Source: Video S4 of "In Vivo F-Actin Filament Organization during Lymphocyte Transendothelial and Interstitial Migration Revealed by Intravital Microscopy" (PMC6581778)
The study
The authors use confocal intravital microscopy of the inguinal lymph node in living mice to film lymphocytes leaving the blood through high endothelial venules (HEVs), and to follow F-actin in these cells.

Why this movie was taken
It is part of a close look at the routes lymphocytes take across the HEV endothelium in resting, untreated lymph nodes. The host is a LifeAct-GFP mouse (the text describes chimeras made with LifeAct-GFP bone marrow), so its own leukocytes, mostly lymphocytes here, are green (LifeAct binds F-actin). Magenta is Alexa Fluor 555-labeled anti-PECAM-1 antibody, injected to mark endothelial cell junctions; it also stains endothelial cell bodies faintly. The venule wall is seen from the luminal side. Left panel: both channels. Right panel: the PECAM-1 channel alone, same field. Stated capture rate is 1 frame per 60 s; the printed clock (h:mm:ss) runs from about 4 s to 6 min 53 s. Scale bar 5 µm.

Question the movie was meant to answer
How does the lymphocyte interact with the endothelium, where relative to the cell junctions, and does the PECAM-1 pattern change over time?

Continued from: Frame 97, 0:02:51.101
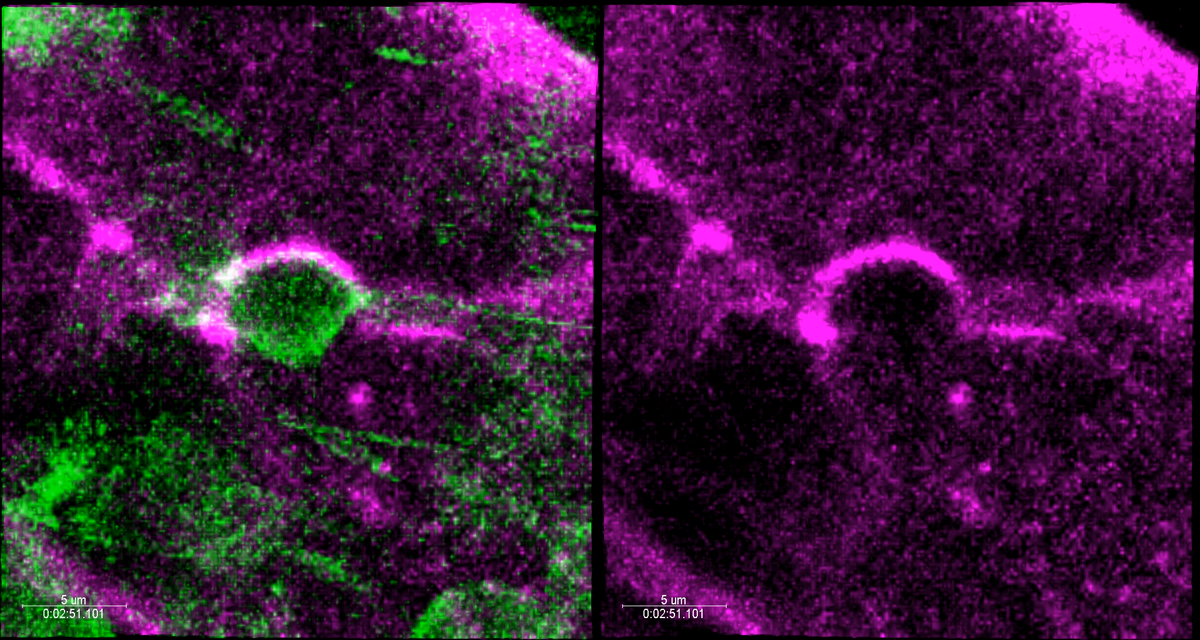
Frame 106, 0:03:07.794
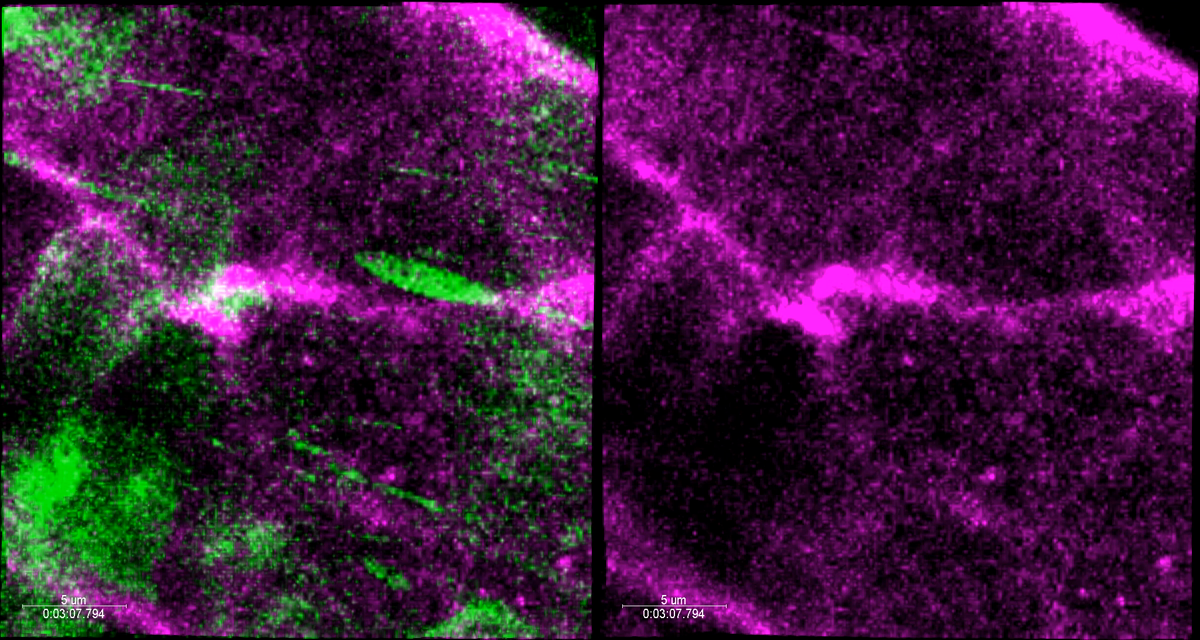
The lymphocyte's body has left the recess it occupied in the endothelial border, and the junction has relaxed behind it. The steep PECAM-1 arch has collapsed into a low, broad, patchy band, as expected if the endothelial edge is no longer pushed upright and its overlapping membranes tilt again. Only a notch about 1 µm wide remains beside the dense flank, so most of the border recovered within about 38 s of the sharp arch's first appearance.

A LifeAct patch about 2 by 4 µm remains at the dense flank, between two PECAM-1-rich strands forming a partly open hook. It may be the trailing end of the lymphocyte squeezing through a narrowed gap. Diffuse LifeAct has become two to four times stronger on both sides of the border beyond the flank, where the cell's extension had pointed, so it could be the body spreading beneath the endothelium. Passage between endothelial cells is therefore more likely, but detachment into the lumen or other cells arriving there remains possible.

A new spindle-shaped leukocyte, about 7 µm long, lies farther along the border. Its alignment with the flow streaks suggests a slower passing cell, though it could be the same lymphocyte released.

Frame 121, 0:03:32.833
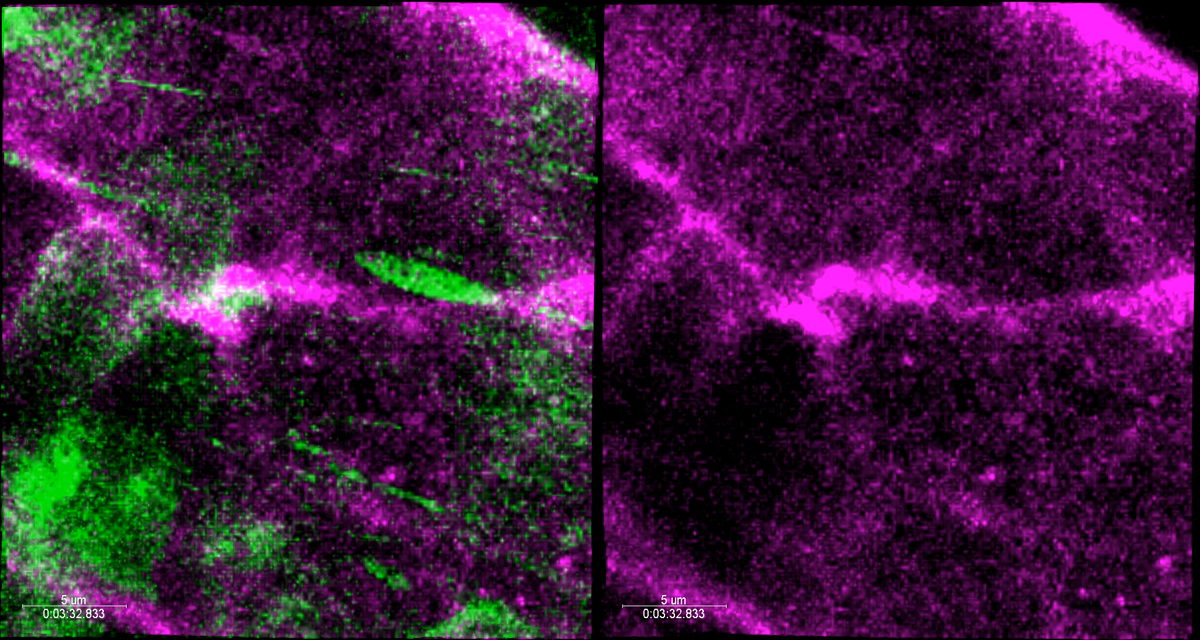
The lymphocyte and the endothelium show no new step here. The LifeAct patch at the dense flank, the PECAM-1 hook and the passing-cell streaks repeat in fine grain, so this is almost certainly one held scan. It cannot show whether the lymphocyte lingered in the border or whether the junction stayed relaxed.

The held view does refine how far the junction has closed. The notch enclosed by the two strands of the hook opens on the side where the cell body had been. LifeAct overlaps it, as expected if a thin, F-actin-rich part of the lymphocyte still holds the endothelial edges apart while the border beside it has settled. A fold in the junction with a leukocyte above or below it would look similar, so a trailing end in a narrowing gap remains only the likelier reading.

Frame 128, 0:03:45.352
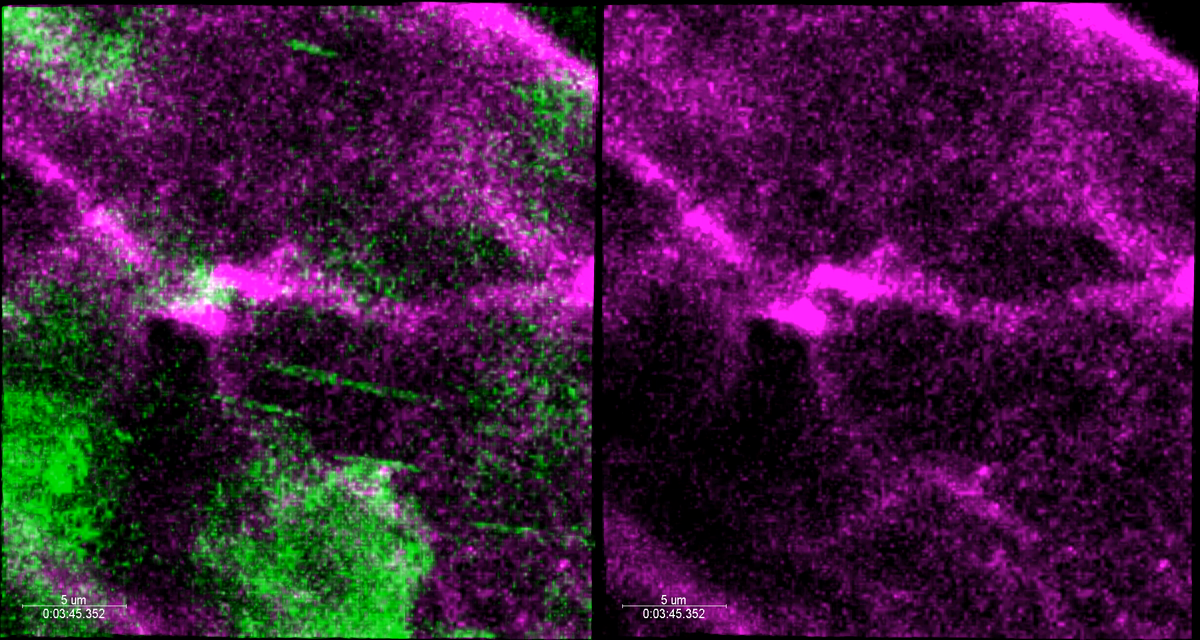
The lymphocyte's remaining contact with the endothelial border has narrowed to a small foothold, while the junction on either side stays settled. LifeAct, now about 2.5–3 µm across and fainter in total, overlaps the edges of two dense PECAM-1 lobes that nearly touch, offset by about 1.5–2 µm. It sits about 1 µm farther from the recess that held the cell body, as expected of a trailing end being drawn away along or through the border. However, the diffuse LifeAct flanking the border has faded by more than half, weakening my guess that the body was spreading just beneath it. It may have moved deeper, or that signal came from other cells.

The spindle-shaped leukocyte has gone, which fits a passing cell.

A different leukocyte, about 11 µm across, now occupies the wall away from this junction. A faint PECAM-1 arc follows its near edge, suggesting endothelial membrane draped against it, though a shift in wall height could have brought both into view.

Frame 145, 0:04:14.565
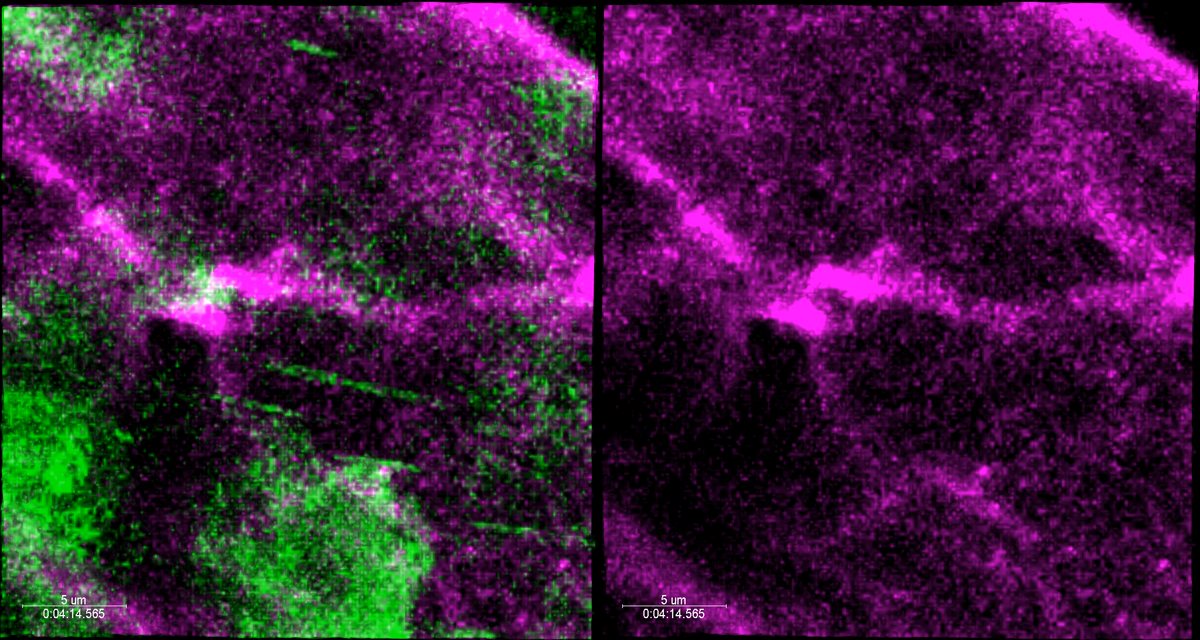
The lymphocyte and the endothelium show no new step here. The small LifeAct foothold, the dense PECAM-1 lobes and even the passing-cell streaks repeat in fine grain, so this is almost certainly one held scan. It cannot show whether the trailing end stalled or whether the larger leukocyte away from this junction is firmly attached.

The held view does show where the foothold sits. LifeAct is centred beside the lobes, in the weakly labelled stretch, roughly 2–3 µm long, before the next sharp border segment, so the cell is not obviously holding the lobes apart. A narrow passage through that weak stretch is possible, but so is a last contact on the luminal surface, with the lobes being a fold in the endothelial junction. Loss of the foothold and re-formation of a continuous PECAM-1 border would favour completed passage, though detachment could look the same.

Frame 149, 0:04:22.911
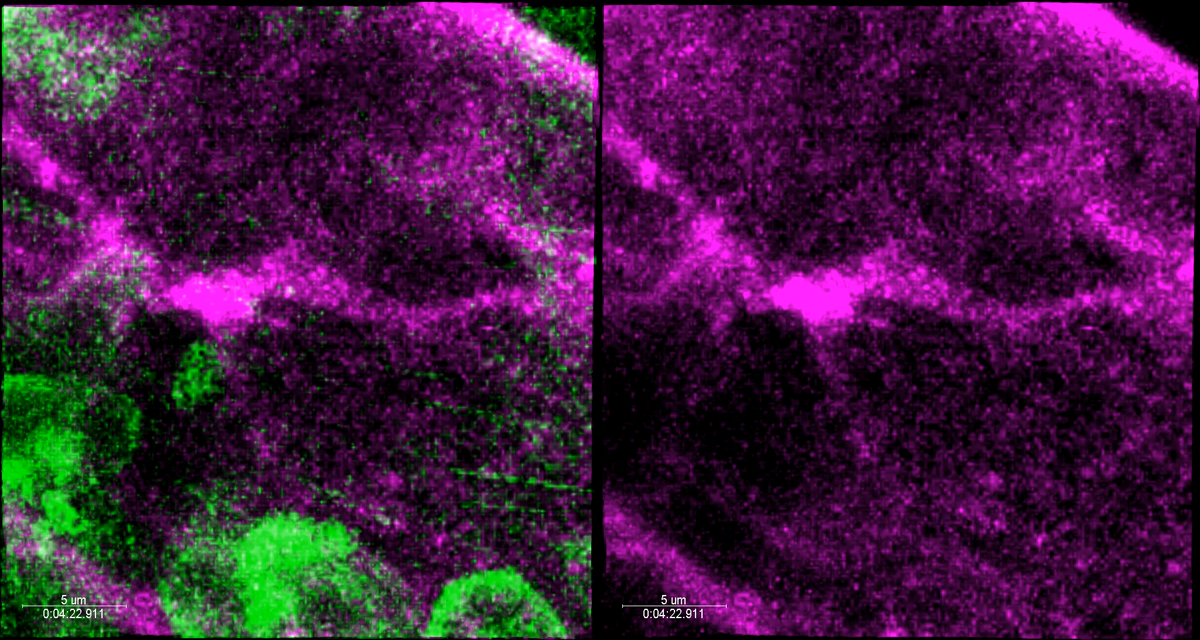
The lymphocyte has given up its foothold at the endothelial border, and the junction there has drawn together. The two PECAM-1 lobes are now one dense mass about 4 µm long with no notch or LifeAct patch. The weak stretch toward the next border segment is shorter and carries grainy label, so resealing is underway or already done. The dense mass could be overlapping endothelial membrane folded back as the edges close. This fits completed passage between endothelial cells, although detachment into the lumen remains possible.

A compact LifeAct patch, about 2 by 3.5 µm, has appeared in the PECAM-1-poor pocket beside the mass, roughly 4 µm from the old foothold. It could be the same lymphocyte after sliding off the junction, above or below the endothelium, or the tip of another.

The larger leukocyte away from this junction has lost its PECAM-1 arc and shows a dense F-actin lobe, while a ring-shaped neighbour has appeared. With so many cells altered together, a small depth shift may contribute, including to the apparent closure.

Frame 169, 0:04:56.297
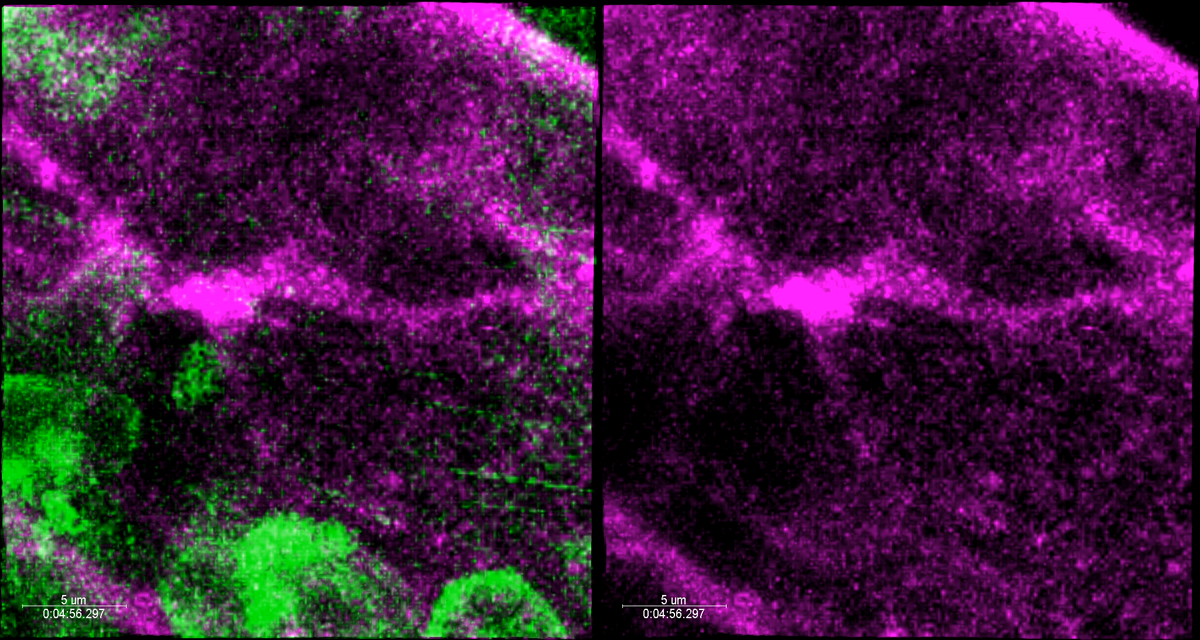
The lymphocyte and the endothelium show no new step here. The dense PECAM-1 mass, the compact LifeAct patch and even the passing-cell streaks repeat in fine grain, so this is almost certainly one held scan. It does not show that the junction stayed closed for 33 s.

The held view does limit what the LifeAct patch can be. At about 2 by 3 µm it is too small for a whole lymphocyte, so the scan probably cuts only an F-actin-rich part of one, such as a protrusion or trailing end. The patch lies only about 1 µm from the dense mass, beside a faint PECAM-1 strand that descends from it, probably the fainter branch border. The surrounding PECAM-1-poor pocket, about 5 by 8 µm, could hold the dim rest of the cell, but a dip in the wall would look the same. The lymphocyte may therefore remain next to the junction, on either side of the endothelium, and completed passage is still unproven.

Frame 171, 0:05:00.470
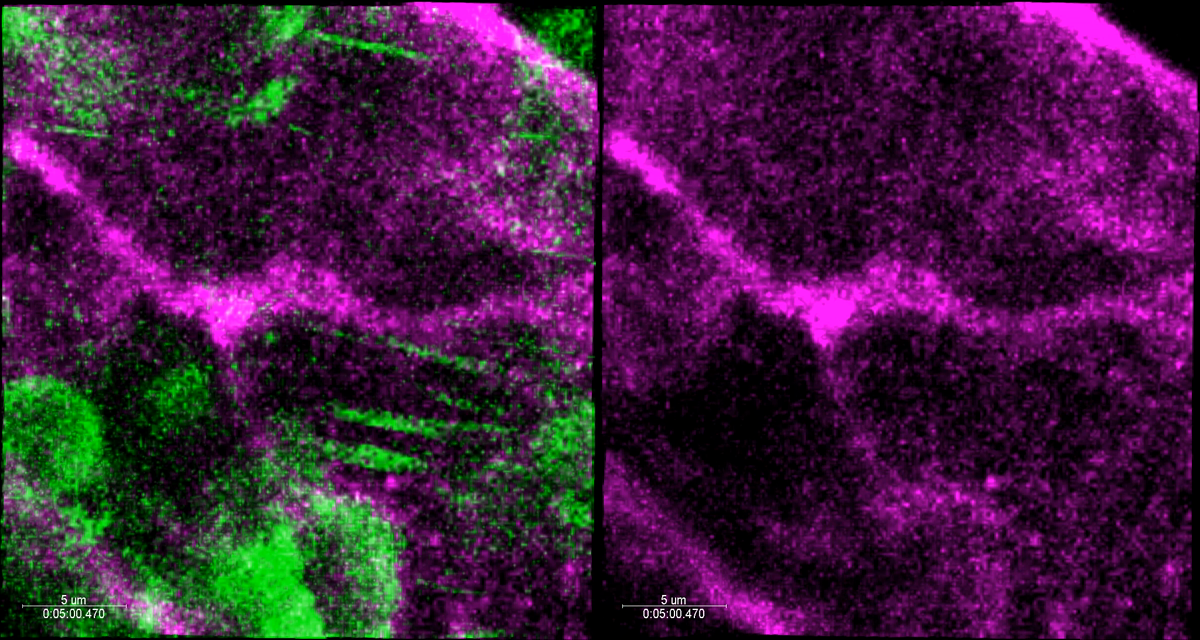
The endothelium has restored a continuous border where the lymphocyte pushed in, no more than 38 s after the previous scan first appeared. The dense PECAM-1 mass has settled into a compact, roughly triangular node about 3 µm across, with three borders meeting at it. The formerly weak stretch beside it is now a nearly unbroken line. Overlapping endothelial edges have probably slid back together and re-formed PECAM-1 contacts, so the lymphocyte probably engaged the border right beside a corner shared by three cells.

Loss of the foothold plus this repair was my test favouring completed passage between endothelial cells, but detachment into the lumen could still end this way. In the neighbouring PECAM-1-poor pocket, the LifeAct patch is dimmer, rounder and about 1 µm farther from the node. A lymphocyte sinking beneath the endothelium would fit, as would a focus shift or F-actin loss.

Fresh, thick LifeAct streaks suggest that leukocytes still pass in the flow. PECAM-1 again lines the larger leukocyte's edge, so another cell may be pressing into the wall there.

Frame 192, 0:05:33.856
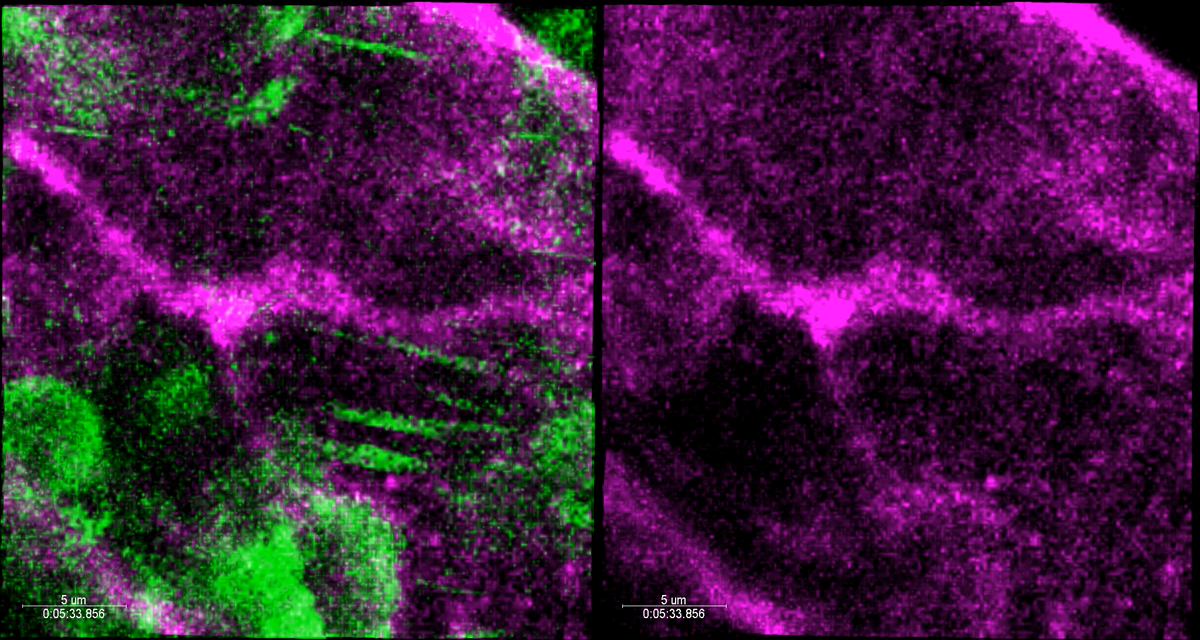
The lymphocyte and the endothelium show no new step here. The PECAM-1 node, the round LifeAct patch and even the passing-cell streaks repeat in fine grain, so this is almost certainly one held scan. It does not show that the repaired border stayed stable for 33 s.

The held view does limit what "restored" means. Beyond the node, the endothelial border is still a broad, patchy hump about 4–5 µm long before it thins, much like the stretch present before the lymphocyte engaged, so the overlapping edges have probably returned to a tilted arrangement. Continuous PECAM-1 shows adhesion molecules lining the border, not that the barrier is sealed, which in other vessels depends largely on VE-cadherin.

The branch descending from the node is faint and broken but traceable for several micrometres, so a three-cell corner there is probable.

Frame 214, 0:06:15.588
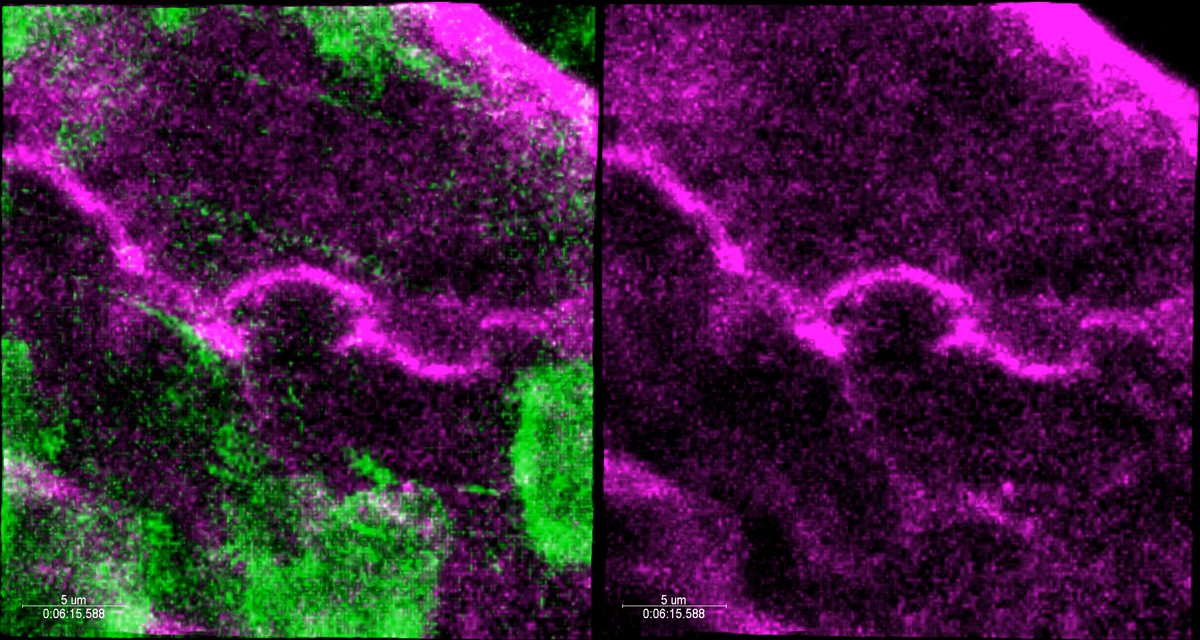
The endothelial border has bent again at the site it had just repaired. By 5:38 a broad, patchy PECAM-1 arch surrounded a dark recess about 3–4 µm wide next to the node. It has since sharpened into a thin arch 6–7 µm across, bowing about 3 µm, with inturned feet roughly 4 µm apart. Beyond it, the border curves the opposite way and is offset from the next segment.

The endothelium thus repeats its earlier sequence, patchy arch then crisp arch within one scan interval, yet no LifeAct-labelled cell fills the recess in either scan. An unlabelled leukocyte, possible in a chimera, could be pushing the junction upright at a favoured crossing site. Alternatively, the junction is scalloped and a shift in wall height reveals it, since the vessel's bright edge has broadened too. Either way, an arch alone does not prove passage by a LifeAct-positive lymphocyte.

The LifeAct patch beside the branch first became brighter and compact, about 2.5 by 3.5 µm and 1–2 µm closer to the branch, then lost its distinct outline, while a thin streak now skirts the node. That lymphocyte's fate stays unresolved. A ring-shaped leukocyte about 9 µm long lies farther along, clear of the arch.

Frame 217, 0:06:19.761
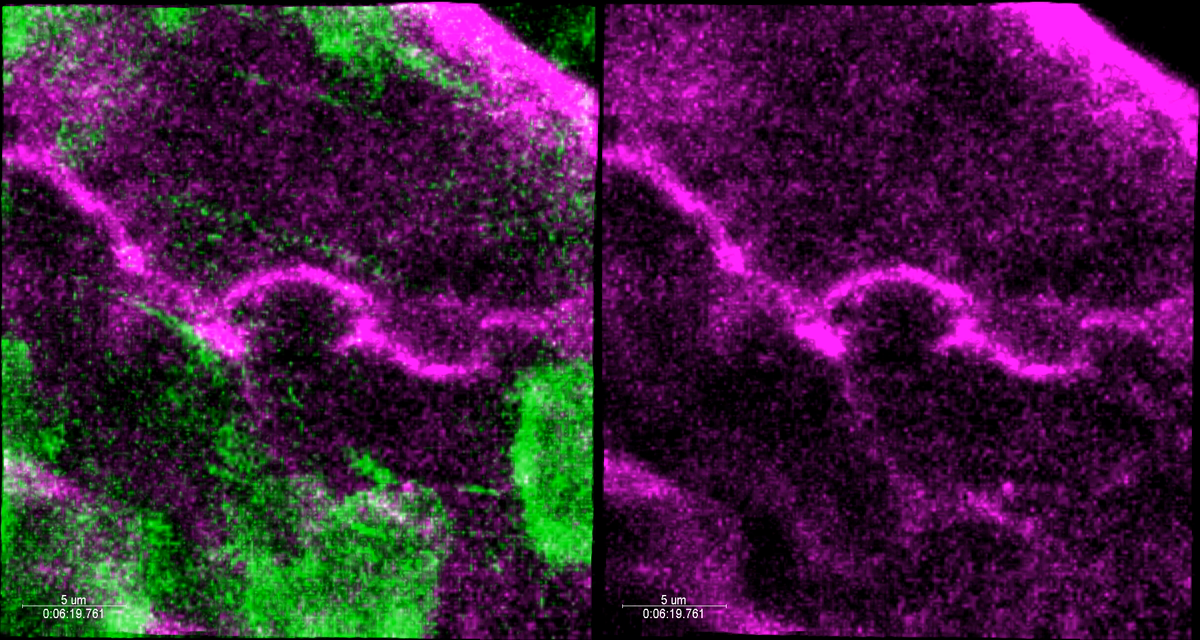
The lymphocytes and the endothelium show no new step here. The PECAM-1 arch, the LifeAct streak skirting the node and the grain around them all repeat, so this is almost certainly one held scan. It does not show that the junction stayed bent for these 4 s.

The held view does sharpen the question of what fills the recess. A LifeAct-positive lymphocyte cut through its nucleus should still show an F-actin cortex, as the first ring-shaped cell did, yet no such rim lines the inside of the arch. An unlabelled leukocyte, or a scalloped junction with no cell in it at this depth, therefore fits better than a dim part of the earlier lymphocyte. PECAM-1 thickens at both feet of the arch, but the roughly 4 µm between them has no rim, so the endothelium again shows a half-ring rather than a demonstrated pore.

